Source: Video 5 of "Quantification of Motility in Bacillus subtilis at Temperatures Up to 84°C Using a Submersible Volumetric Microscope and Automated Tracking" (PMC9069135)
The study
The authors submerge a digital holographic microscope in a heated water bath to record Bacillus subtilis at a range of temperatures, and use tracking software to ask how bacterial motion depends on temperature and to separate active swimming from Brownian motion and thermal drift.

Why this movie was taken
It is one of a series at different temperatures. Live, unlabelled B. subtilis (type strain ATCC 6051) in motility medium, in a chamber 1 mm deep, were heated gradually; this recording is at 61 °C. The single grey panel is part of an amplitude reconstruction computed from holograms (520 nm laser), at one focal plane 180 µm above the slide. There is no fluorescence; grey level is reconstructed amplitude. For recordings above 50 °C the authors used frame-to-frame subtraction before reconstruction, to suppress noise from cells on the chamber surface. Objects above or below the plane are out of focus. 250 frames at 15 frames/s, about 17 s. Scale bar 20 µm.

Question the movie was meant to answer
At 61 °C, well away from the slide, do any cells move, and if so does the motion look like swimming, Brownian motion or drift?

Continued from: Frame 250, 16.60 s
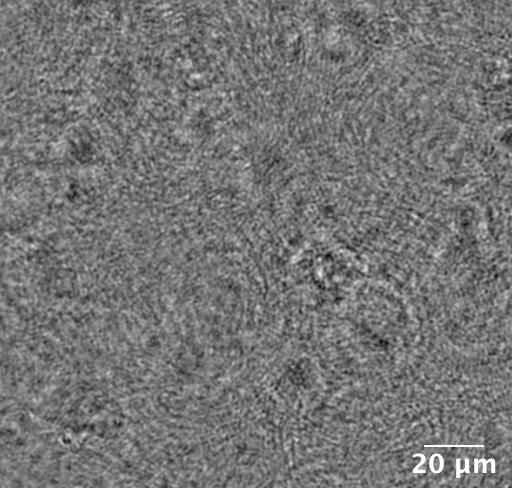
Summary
*Bacillus subtilis* swims by using ion flow through membrane stators to rotate flagella, while water collisions jostle every rod and convection can carry rods together. At 61 °C, above its usual growth limit, some cells still swim.

At least a dozen faint bodies cross the plane on directed paths at about 20–58 µm/s, with headings in many directions. Examples are runs along the bottom (1.1–3.4 s), leftward above centre (2.5–4.1 s), two near-parallel runs at about 58 µm/s (9.2–11.5 s) and a rod crossing from the left edge (13.5–16.6 s). One slow swimmer kept about 13 µm/s from 5.6 to 13.4 s. Some appear as rods lying along their paths, and one turned sharply at 4.1–4.3 s.

Other bodies only drift and jiggle. The two at the lower left moved about 19–22 µm in 16.6 s and the top body about 16 µm, up and to the left, near 1 µm/s. An out-of-focus patch right of centre moved a similar distance up and to the right.

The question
Answered: cells do move, in three ways. Some swim, because their paths are long, fast, and differ in direction at the same moment, which neither Brownian motion (about 1.6 µm in 1 s) nor one flow can give. In the companion movie of killed cells at 84 °C, two bodies instead travel on nearly parallel lines at similar speed, as drift should look. Other bodies are passive, with slow convection and local jiggling. The swimmers are faint and are best seen by following them between neighbouring frames, as at 2.60–3.40, 9.93–10.93 and 13.67–14.27 s. The small step at 10.93 s is not one of them: that body jiggles within a few micrometres from about 9.3 to 11.7 s. Speeds are projections onto one plane, so true speeds may be higher. The fraction of cells that swim, and whether passive ones are dead, remain unresolved.

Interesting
1. The fastest cells, near 58 µm/s, are about three times the run speed of about 19 µm/s measured elsewhere in liquid (PMC7298715). Motors and ion drive therefore work, at least for seconds, above the growth limit, probably helped by thinner water. Confidence is high for swimming and moderate for the cause. Non-flagellated and uncoupler-treated cells at the same temperature would test it.

2. One cell ran leftward at 38 µm/s, swung through about a right angle at 4.1–4.3 s, went on at about 20 µm/s, then turned again. Tumbling may therefore survive at 61 °C. Confidence is moderate, because depth motion is unseen; three-dimensional tracks of many cells, with a straight-swimming mutant as control, would test it.

3. Passive bodies at the lower left and top drift one way while the patch right of centre drifts the other way across the field. Convection that changes with depth or place could do this. Confidence is moderate; inert beads tracked in three dimensions would test it. Swimmers and passive bodies side by side also suggest that cells differ in heat tolerance, though clumps, spores or debris may be among the passive ones.

